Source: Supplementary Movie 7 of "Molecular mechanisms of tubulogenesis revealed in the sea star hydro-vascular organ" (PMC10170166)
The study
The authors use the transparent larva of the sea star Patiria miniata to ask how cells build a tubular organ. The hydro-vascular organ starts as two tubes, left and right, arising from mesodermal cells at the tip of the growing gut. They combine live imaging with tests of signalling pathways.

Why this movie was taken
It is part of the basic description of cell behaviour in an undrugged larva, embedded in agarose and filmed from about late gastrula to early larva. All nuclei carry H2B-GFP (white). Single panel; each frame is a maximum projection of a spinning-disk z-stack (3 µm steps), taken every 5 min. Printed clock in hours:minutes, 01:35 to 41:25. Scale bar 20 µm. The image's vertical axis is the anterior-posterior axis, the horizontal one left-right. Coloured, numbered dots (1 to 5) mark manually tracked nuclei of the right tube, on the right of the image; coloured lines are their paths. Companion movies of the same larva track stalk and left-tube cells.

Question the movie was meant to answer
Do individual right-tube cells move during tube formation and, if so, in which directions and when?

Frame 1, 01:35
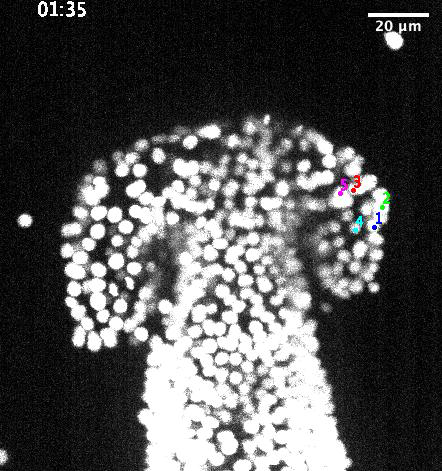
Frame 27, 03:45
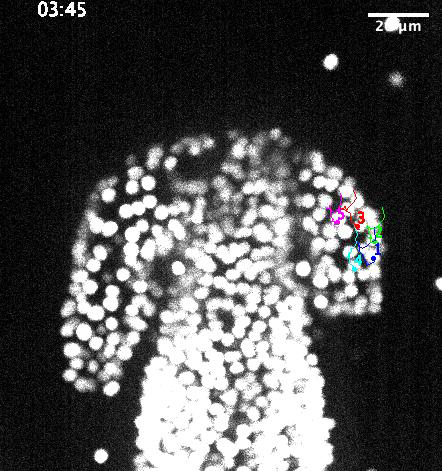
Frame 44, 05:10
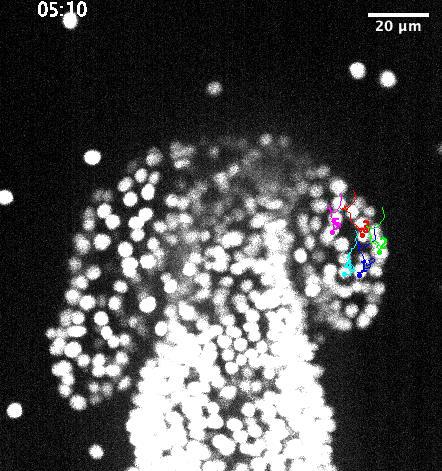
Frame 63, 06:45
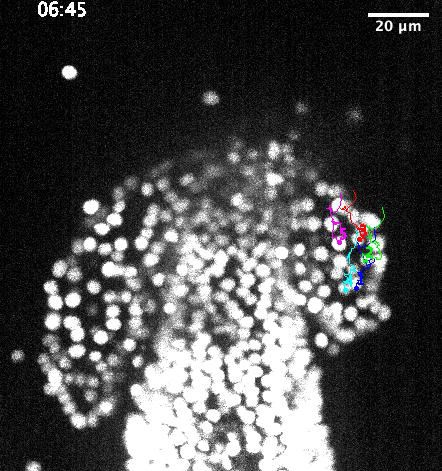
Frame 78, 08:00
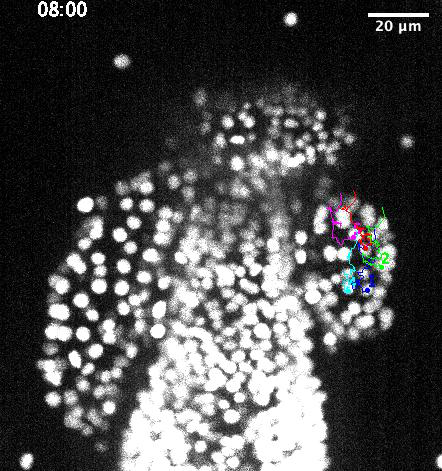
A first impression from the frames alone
Tracked right-tube cells spread along the tube far more than its visible length changes, and cell 4 overtakes its neighbours. Seen: cells 5 and 2 start only about 4 µm apart along the anterior-posterior axis (about 14 µm in all, mostly left-right) and end about 40 µm apart. Cell 4 starts as the most posterior of the five, runs beside cell 1 at about 06:45, crosses toward the outer flank around 28-31 h and ends well anterior of cells 1 and 2, level with cell 3. The visible right pouch lengthens only about 1.5-fold, so uniform stretching would not produce this spread or the change of order. Inference: the epithelium turns separation around the tube into separation along it, by neighbour exchange or helical shear of the wall, mostly after the tip has stopped advancing. Rearrangement would then continue as fluid-like mixing long after elongation ends. The notes report the dispersal but not the order change or the comparison with tube stretch.

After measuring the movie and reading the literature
Tracked tube cells spread unevenly; one pair swaps
In one sea star larva, five hand-tracked nuclei in a growing tube fan out along it, but the excess is mostly one cell near its front end, only one of eight clearly separated pairs clearly changes order, and flat projected images cannot show whether neighbours were exchanged.

First, what failed. The central claim, that tube cells change order along the axis, needs an independent track of cell 4 past cells 1 and 2. I tried this in Movie 5, the same larva without marks on this tube. The follower leaves the hand track at the overtaking, usually loses cells 1 and 4 before frame 150, and gives an order that depends on its starting frame. The overtaking therefore rests on the authors' manual tracks, which look continuous by eye. Neighbour exchange needs 3D stacks or membranes and could not be tested.

As drawn, the tracks do spread. The axial gap between cells 2 and 5 grows from 14 to 120 px, and cell 4 ends ahead of 1 and 2. The counts are modest. Using one nuclear diameter as a clear gap, 1 of 8 right-tube pairs inverts from start to end (2/4) and 0 of 9 after 10 h. Cells 1 and 4 begin level, and cells 3 and 4 end level after their markers nearly coincide around frames 310-360. The overtaking dates to about 8-11 h, not 28-31 h.

The spread is mainly one cell. From 9.2 h to the end the axial range grows 1.8-fold with cell 5 and 1.25-fold for cells 1-4, while the tube grows about 1.35-1.5-fold by eye. Early on, cells 5 and 2 sit side by side on an arched pouch; their total distance barely changes while its direction turns, as expected if the wall straightens (inference). Later the front half of the tube draws out, carrying cell 5.

Unmarked right-tube nuclei shear in 2 of 5 time windows, lateral ones moving posterior. This has the right sign for cell 4 passing cell 2 but supplies about 28 of 73 px. It is uncorrected for multiple windows, barely excludes zero in the first, and the left tube shows no mirror image then. Fluid-like mixing long after elongation is not supported.

Elsewhere, the left tube of this larva has 1 of 8 clear inversions. The second larva has 0 of 9 pairs read automatically, with only adjacent cells 6 and 7 swapping by eye.

The source paper shows these paths and plots axial positions of 30 cells. It says cells keep their relative axial positions in phase two, and by clear gaps the right tube agrees. Circumferential intercalation and cell sliding are established in fly tubes. What remains new is small: which cell outruns the tube, one clear inversion per tube in one larva, and a weak shear.

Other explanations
1. Neighbour exchange as a substantial contributor (~20%).
For: affine shear does not explain cell 1 versus 4; one clear inversion in each tube of larva 1 (pair 2/4 both times).
Against: 0 of 9 clear pairs after 10 h in the right tube; 0 of 9 pairs in larva 2. Residuals from affine fits (8-12 px per 3 h) mix motion with linking error. No neighbours were identified.

2. Two walls superimposed, or the tube rolling in depth (~30% as main cause of the inversion).
For: maximum projections; markers 3 and 4 coincide in frames ~310-360; left cells 2-4 drift medially together.
Against: rolling alone does not change AP order. Methods say only in-focus nuclei moving in x and y were tracked.

3. Track identity jump (~35% for the 4/1/2 events, ~45% for late 3 versus 4).
For: the follower departs from cell 4 at 118 (or 101) and cell 1 at 114, right at the overtaking; its end order depends on the start frame.
Against: by eye at 3-frame steps the marked nucleus looks continuous, and the follower itself merges nuclei, so it is no better authority.

4. Uniform stretch: adequate for cells 1-4 start to end (x1.4); not for cell 5 or the 2/4 order.

5. Whole-larva wobble: rejected, it moves nuclei together.

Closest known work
Nearest: PMC10170166 (source, opened): same tracks, paths and AP curves. Left as new: the comparison with tube stretch, which singles out cell 5; one clear inversion (2/4) in each tube of larva 1; a weak shear of untracked right-tube nuclei.

PMC4251826 (opened by passages): Drosophila renal tubule; rings of cells intercalate into lengthwise neighbours while the tubule grows 82 to 331 um. Same proposed mechanism; there it is shown, here it is not.

PMC5997448 (opened by passages): Drosophila hindgut; chiral cell sliding without junction remodelling. A non-exchange alternative; no handedness can be assigned here.

PMC9001670 (opened by passages): sea cucumber hydrocoel lobes; proposes remodelling or radial intercalation. Related organ, later stage; the passages read gave no live cell tracks.

PMC7850623, PMC8126414: seen in search only. Five searches (19, 20, 30, 31, 35) returned no follow-up on cell rearrangement in Patiria tubes.

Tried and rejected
- Claim in my first version that an independent follower confirmed the inversion: withdrawn. I had compared its last point before loss with a later hand position.
- Claim that the right tube contradicts the paper's phase 2 statement: withdrawn; 0 of 9 clear inversions after 10 h.
- Greedy overlay tracker lost cells 3 and 4; replaced by Viterbi.
- Long optical flow for cells 1 and 4 from early frames drifted into the gut.
- Left cell 9 read-out jumped onto same-coloured cell 2; excluded. Left 1, 7 and 8 were not read.
- Movie 8 cell 7 (white) was not read automatically; cells 6 and 4 have weak read-out in about a third of frames.
- Overtaking as a 28-31 h event; all five cells outrunning stretch: both rejected.
- Neighbour turnover not attempted: 172 of 2615 tracklets last at least 3 h.

